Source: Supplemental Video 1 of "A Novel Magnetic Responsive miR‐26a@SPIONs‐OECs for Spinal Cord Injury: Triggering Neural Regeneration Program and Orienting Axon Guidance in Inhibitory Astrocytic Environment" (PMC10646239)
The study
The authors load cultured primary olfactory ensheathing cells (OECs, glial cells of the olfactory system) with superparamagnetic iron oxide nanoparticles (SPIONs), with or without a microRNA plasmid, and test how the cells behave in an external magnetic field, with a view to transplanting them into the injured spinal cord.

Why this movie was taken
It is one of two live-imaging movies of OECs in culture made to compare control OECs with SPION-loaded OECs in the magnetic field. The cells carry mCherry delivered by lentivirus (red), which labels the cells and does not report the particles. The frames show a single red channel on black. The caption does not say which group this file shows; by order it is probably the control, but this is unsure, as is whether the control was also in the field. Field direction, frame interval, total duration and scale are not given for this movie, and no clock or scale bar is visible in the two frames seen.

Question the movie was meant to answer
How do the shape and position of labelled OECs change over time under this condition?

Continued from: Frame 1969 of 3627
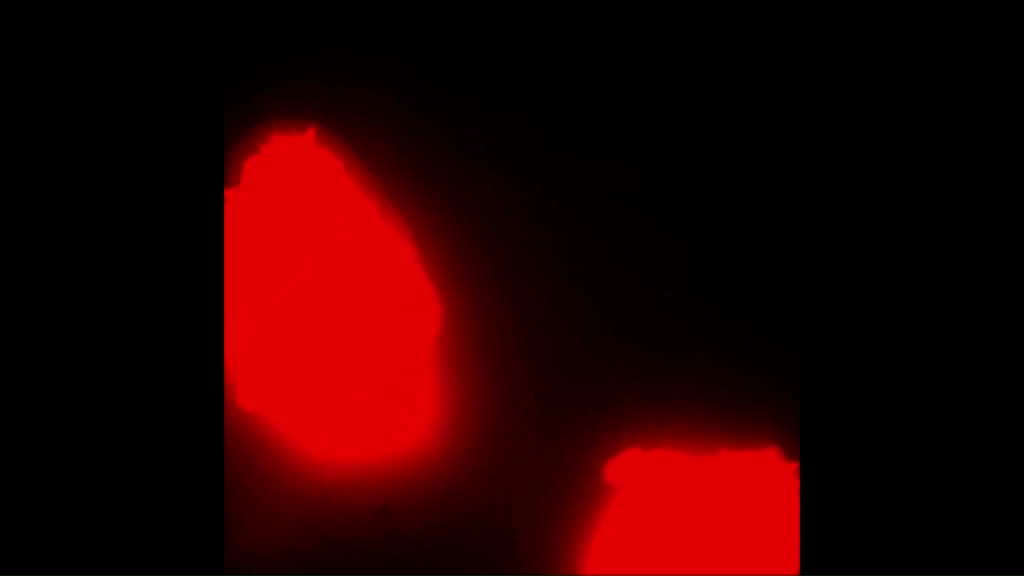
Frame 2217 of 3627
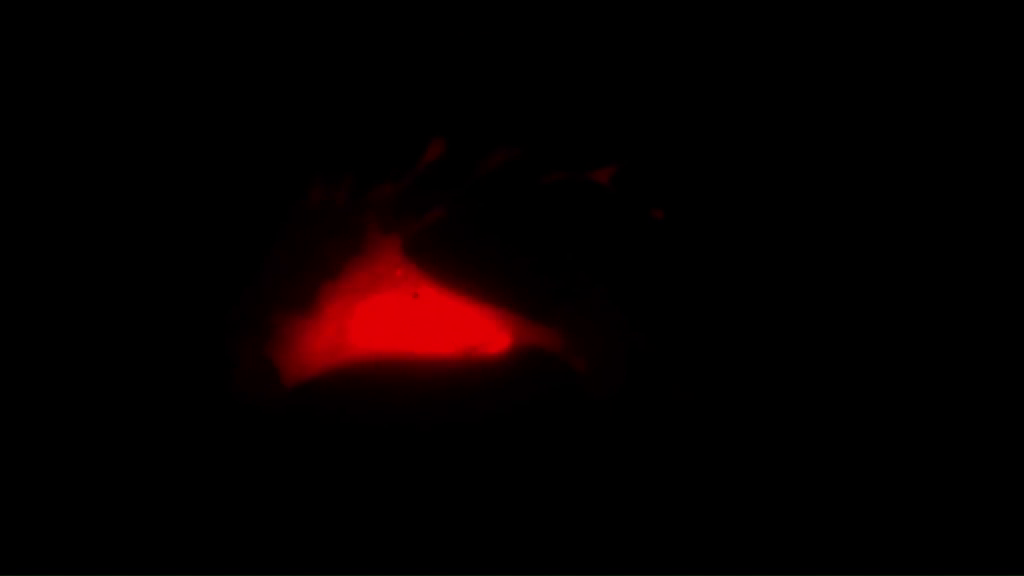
The view returns to the same large olfactory ensheathing cell, which still spans its three corners. This confirms that the two bright masses were an interruption and not growth or fusion. The cell keeps spreading locally: its shoulder climbs farther outward and leans toward the front side, sharpening as the flank below it curves inward, and a dim, curved extension lengthens beyond the front tip. The rear corner and the brighter part of the tip keep their places. Probably protrusion adds adhesions at two corners while actomyosin tension holds the edges between them. The mCherry-rich patch seems to widen at the end, but the faint neighbours brighten too, so exposure or display explains this better than cytoplasm spreading.

The neighbours are active too. A small faint body just beyond the shoulder lengthens into an oblique spindle reaching back toward it, and a dim process trails from the compact cell farther out. The lost link was therefore probably not a lasting retraction, and thinning or low signal may have hidden it. The more distant neighbours barely move. Local process extension without shared displacement still favours self-driven behaviour over a uniform pull.

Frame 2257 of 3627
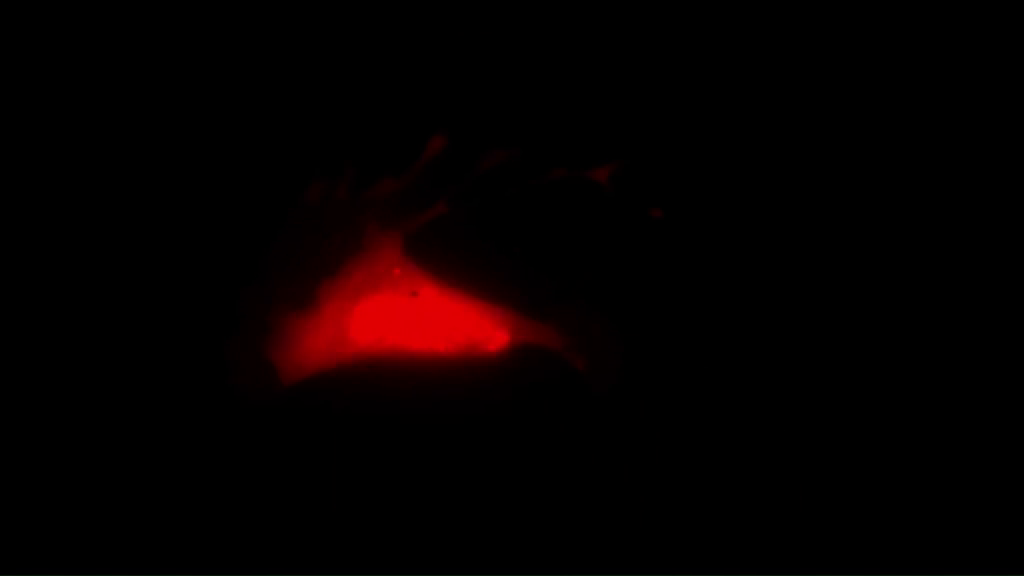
The large olfactory ensheathing cell keeps its three-cornered shape: shoulder, rear corner and front tip stay within the small jitter between frames. The mCherry-rich patch returns to its narrower outline while the faint neighbours dim with it, which supports the earlier reading that its widening came from exposure. Adhesions at the corners probably still balance the tension along the edges.

The neighbours beyond the shoulder continue to act locally. The outer end of the oblique spindle reaches a little farther from the large cell, and the compact cell farther out edges the same way, its trailing process still visible. Other neighbours barely move, so slow self-driven crawling explains this better than a shared pull.

In between, another field or magnification briefly intrudes. It shows a very bright OEC, or cells in contact, with a neck opening into a fan edged by short spikes, probably a lamellipodium with ruffles or filopodia. The spikes sharpen slightly, but saturation hides cell boundaries. This is not the large cell spreading.

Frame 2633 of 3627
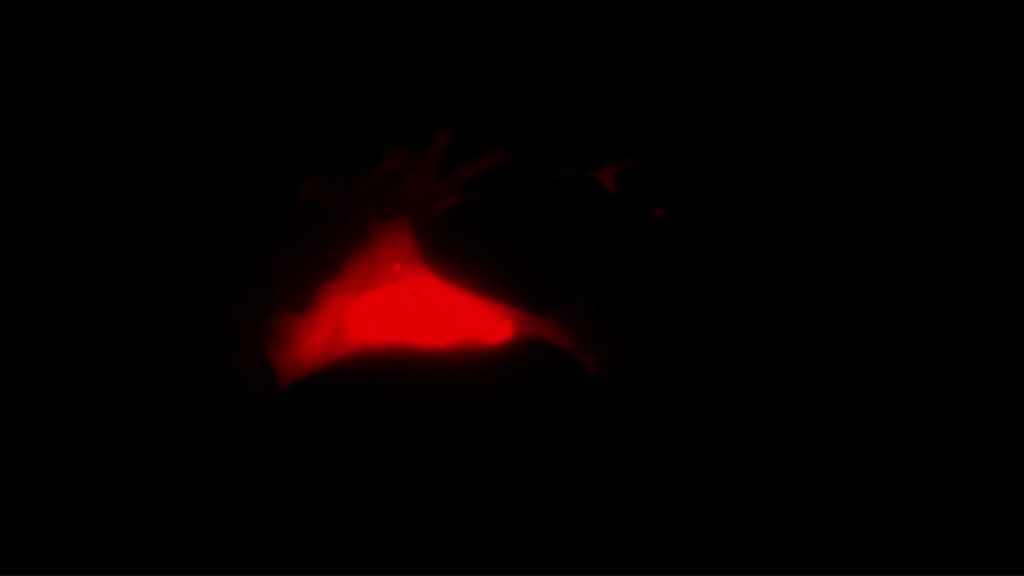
The large olfactory ensheathing cell now shifts its middle slightly toward the shoulder while its rear corner stays anchored. The shoulder widens outward and toward the front side, the inward-bowed flank opposite draws in, and the front process lengthens a little along its curve. Probably new lamellipodial adhesions at the shoulder let actomyosin tension pull the loosely attached flank after it. The mCherry-rich patch gradually expands toward the shoulder; the neighbours brighten somewhat over the same period, so rising signal as well as cytoplasm following the shoulder could explain this. The patch advances around the dark spot, which stays put and fades as the signal saturates around it, so its fading tells little about where it lies.

Nearby, the oblique spindle edges away from the shoulder, shortens and dims as the shoulder closes on it. The compact cell farther out does not leave: it dims and draws out into a thin process in nearly the same place. Another thin cell beside them extends a long process back toward the shoulder. The far neighbour mainly rearranges its arms, and the smallest stays put. These changes point in different directions, so they argue against a uniform pull, although a weak cue remains possible.

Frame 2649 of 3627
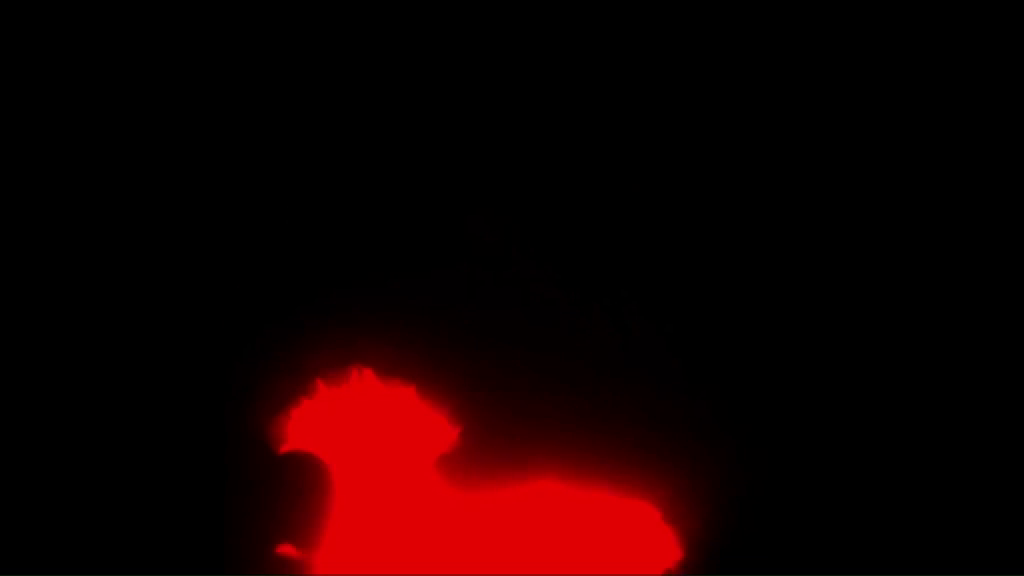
The large olfactory ensheathing cell holds its shape until the view changes: shoulder, rear corner and curved front process keep their places, and its neighbours do not move appreciably. Adhesions at the corners probably still balance the tension in the edges, so the widening of the shoulder seen before is too slow to register here.

The very bright cell or cells that then replace it, all at once, probably belong to the other field seen earlier, since a neck again opens into a spiky-edged fan. The neck joins a broad, rounded body, and a short process projects near its base. The fan's spikes are probably filopodia or retraction fibres along a spread lamella; they stay put while this field is in view, so advance and withdrawal cannot be told apart. Saturation hides any boundary between cells, so this could be one polarised cell or several in contact. It gives no evidence of fusion or magnetic attraction.

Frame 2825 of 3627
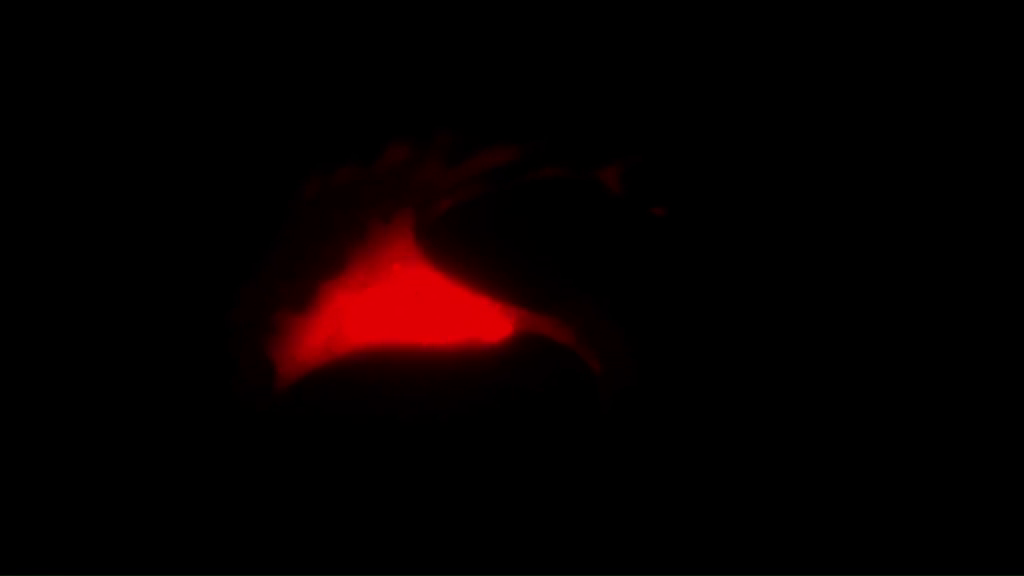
The large olfactory ensheathing cell returns to view with the same three-cornered shape and then essentially holds it. Its shoulder, rear corner and curved front process keep their places, and the flank between rear and front stays smooth and inward-bowed, so corner adhesions probably still balance actomyosin tension along the edges. The saturated mCherry-rich patch widens and narrows repeatedly without any edge moving, so this is not cytoplasm being redistributed. The dark spot keeps its place but comes and goes with that flicker, so its earlier fading is weak evidence that it lies outside the cell.

Among the neighbours, the far cell slightly reshapes its arms, and a thin spindle, either its process or a separate cell, becomes clearer beside it. The smallest cell and the oblique spindles barely move. These small, local changes give no evidence of a shared pull, though a weak, slow bias cannot be excluded.

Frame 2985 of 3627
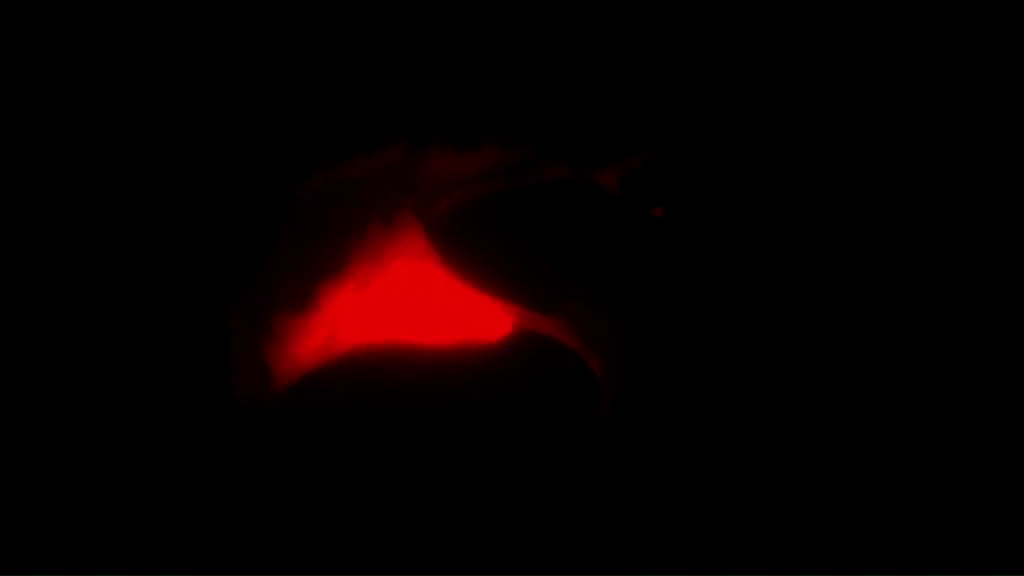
The large olfactory ensheathing cell resumes slow spreading, filling in the inward-curved flank between its shoulder and front. The shoulder's tip and the rear corner hardly move, but the shoulder's steep front side steadily becomes a broader slope, most clearly in the second half. Probably a lamellipodium is advancing along this edge and adding adhesions, so that tension no longer holds it so deeply curved. The mCherry-rich patch widens toward the shoulder together with the moving edge. The neighbours show no common trend, some brightening and one dimming, so some cytoplasm probably follows, although a general rise in signal may add to it. Beyond the curved front process, a very faint extension becomes slightly clearer, too weak to establish new growth.

The far neighbour extends a thin arm outward while a long, thin arc becomes visible between it and the shoulder, probably its own process; the smallest cell stays put. Near the shoulder, the dim spindles blur into a fainter band, through thinning, overlap or focus. Edge spreading without displacement of the whole cell again favours self-driven remodelling over a uniform magnetic pull.

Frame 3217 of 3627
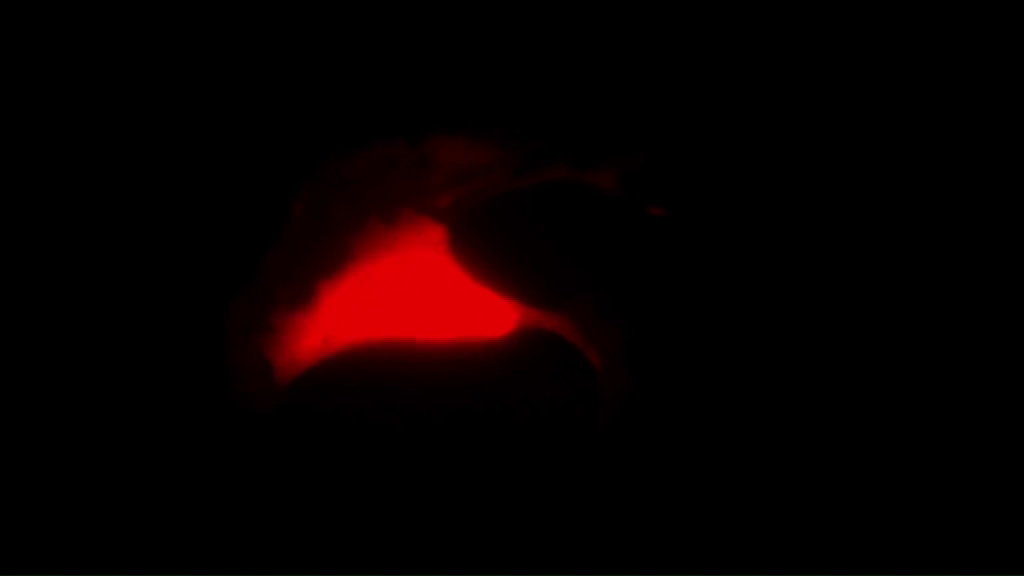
The large olfactory ensheathing cell now spreads fastest at the shoulder while the whole front flank keeps moving out. A small bump appears early on the shoulder's front slope, the pointed corner soon becomes a blunt lobe, and the lobe then creeps more slowly toward the front side. The flank below it also advances, about half as far, so the earlier filling-in is kept; it looks more curved only because the lobe outruns it. Probably a local lamellipodium built new adhesions at the lobe, and actomyosin tension now spans from there to the front process. The mCherry-rich patch widens toward the shoulder as the opposite flank draws in slightly, so the cell middle probably follows, although saturation limits this. The rear corner and front process nearly hold their places.

Among the neighbours, the smallest flattens from a dot into a short spindle, the far cell's outer arm fades while the arc joining it to the shoulder region strengthens, and the end of the band nearest the shoulder gains a brighter spot, perhaps a process end. These differing local changes again favour self-driven remodelling over a uniform pull.

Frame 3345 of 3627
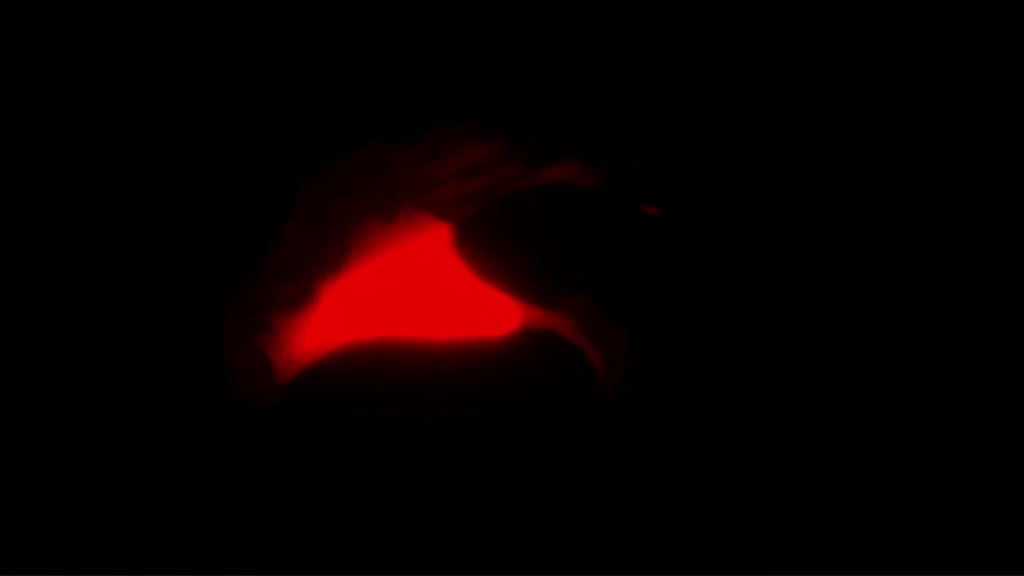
The large olfactory ensheathing cell consolidates its shoulder lobe rather than extending far. The lobe's front corner creeps slowly toward the front side and sharpens again, while the flank below moves out a little and stays inward-curved and the rear corner and front process hold their places. Probably the lamellipodium has slowed and actomyosin tension is pulling the edge taut between the new adhesions and the front. The saturated mCherry-rich patch fills more of the shoulder, mostly at the end. Some cytoplasm may be following, but brightening of the neighbours means exposure could contribute.

The far neighbour, whose body forms the outer end of the arc, pulls back toward the large cell. Its triangular end retreats by about a quarter of the large cell's starting length and loses its shape, and the signal gathers into a denser spindle along the arc, as expected if the outer end lets go and the cell body draws in along its own process. Parallel oblique spindles emerge from the faint band, so it probably contains several aligned cells or processes; the earlier bright spot does not persist. The smallest cell also shifts slightly toward the large cell, opposite to the shoulder's creep, so a uniform pull remains unlikely. Another field intrudes briefly, so the large cell's momentary absence is not biological.

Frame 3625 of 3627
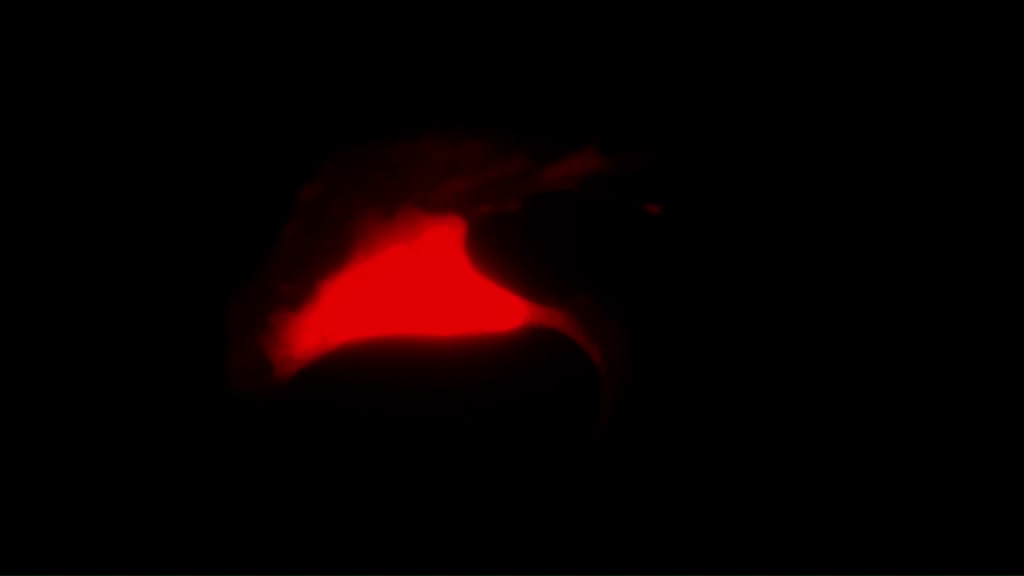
The large olfactory ensheathing cell ends the movie still widening its shoulder lobe around fixed anchors. The lobe's corner creeps steadily toward the front side and becomes blunter, while the flank below steepens and stays inward-curved. Probably a slow lamellipodium adds adhesions at the corner and actomyosin tension holds the edge between it and the front process. Rear corner and process base barely move, but a thin, faint extension beyond the curved process becomes clearer late, which may be slow growth or cytoplasm filling an existing strand.

Beyond the shoulder, the far neighbour straightens from its bent shape into a bright oblique spindle and sends a thin arm outward again. Its outer edge regains only about half the ground it lost, so the retraction is partly reversed. A small spot beside the lobe appears, then stretches into a thin, dim streak, perhaps a neighbour's process. The smallest cell stays put.

Overall, this cell turned from a blunt oval into a three-cornered shape about three and a half times its starting area. Its centre moved by about one starting length, mostly by stretching forward early on, while a rear anchor stayed near its first position. That fits self-driven spreading, but without a known field direction or group, a weak magnetic bias cannot be excluded.

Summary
Olfactory ensheathing cells change shape and crawl by balancing actin-driven protrusion, adhesion and actomyosin pulling. mCherry shows their outlines here, not those forces, so the mechanism is inferred. At frame 1 the large cell was blunt and probably poorly spread. A smaller cell elongated at both ends by frame 177; a ruffled front, from the same cell or another, then appeared at the border while the end facing the large cell faded (gone by about 253). That front advanced, was collapsing by 497 and left by about 600. The large cell bulged on one side, then tapered into a spindle within about 30 frames (around 860–897), its rear margin drawing in by about a fifth of the front's advance. It became an angular wedge by 1521 and a three-cornered cell by 1881, with inward-bowed edges suggesting tension between anchored corners. Its shoulder went on advancing, finishing at 3625 as a blunt lobe opposite a long, curved front process. Dim neighbours extended, withdrew or turned individually; late on, one far neighbour drew its body back along its own process (about 3210–3375). Brief views of other cells, scattered from 57 to 3333, are probably another field and are excluded.

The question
The movie answers this partly. Shape is clear for one cell: blunt oval (frame 1), spindle (1001), wedge (1521), three corners (1881), then a broad shoulder and curved process (3625), with area rising about 3.5-fold. Its centre moved about one starting length, most of it by 1001, while a rear anchor stayed near its first position, so this was displacement mainly through stretching. The border cell changed faster (177–600), but the border hid its path and identity. Neighbours showed mixed, mostly small movements. In the companion movie, a cell's centre also moved about 0.9 of its starting length, but that cell stretched at both ends along one axis to more than four times its length. Shape therefore differs more clearly than displacement, with one main cell in each. Without the group, field direction, timing or scale, neither speed nor magnetic response can be judged.

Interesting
1. The large cell's inward-curved flanks persist between corners (1881–3625), even while the front flank moves outward. In other adherent cells such arcs reflect a balance of cortical and edge tension between adhesions (PMC8391736). I am moderately sure. Imaging paxillin and myosin II, then inhibiting myosin with blebbistatin, should show whether adhesions sit at the corners and the edges relax.

2. The ruffled front collapsed (421–600) while the large cell kept its protrusions. Front persistence may depend on adhesion, since these cells migrate better on laminin through α7 integrin (PMC4831794), or on myosin II at the front, whose inhibition collapses it (PMC5498622). The difference is visible, but the cause is uncertain and only two cells are compared. Varying laminin density while imaging active myosin and adhesion lifetimes would separate these.

3. The large cell's summed mCherry signal rose about fourfold (1–3625) despite clipping, although spreading might be expected to thin its cytoplasm. Dim neighbours' peaks also rose roughly three- to fivefold, and the companion movie brightens too, so the cause is probably shared: reporter accumulating after lentiviral delivery, or changing exposure. I have low confidence in which, since display flickers. Unsaturated z-stacks with fixed exposure and a reference dye would separate these.

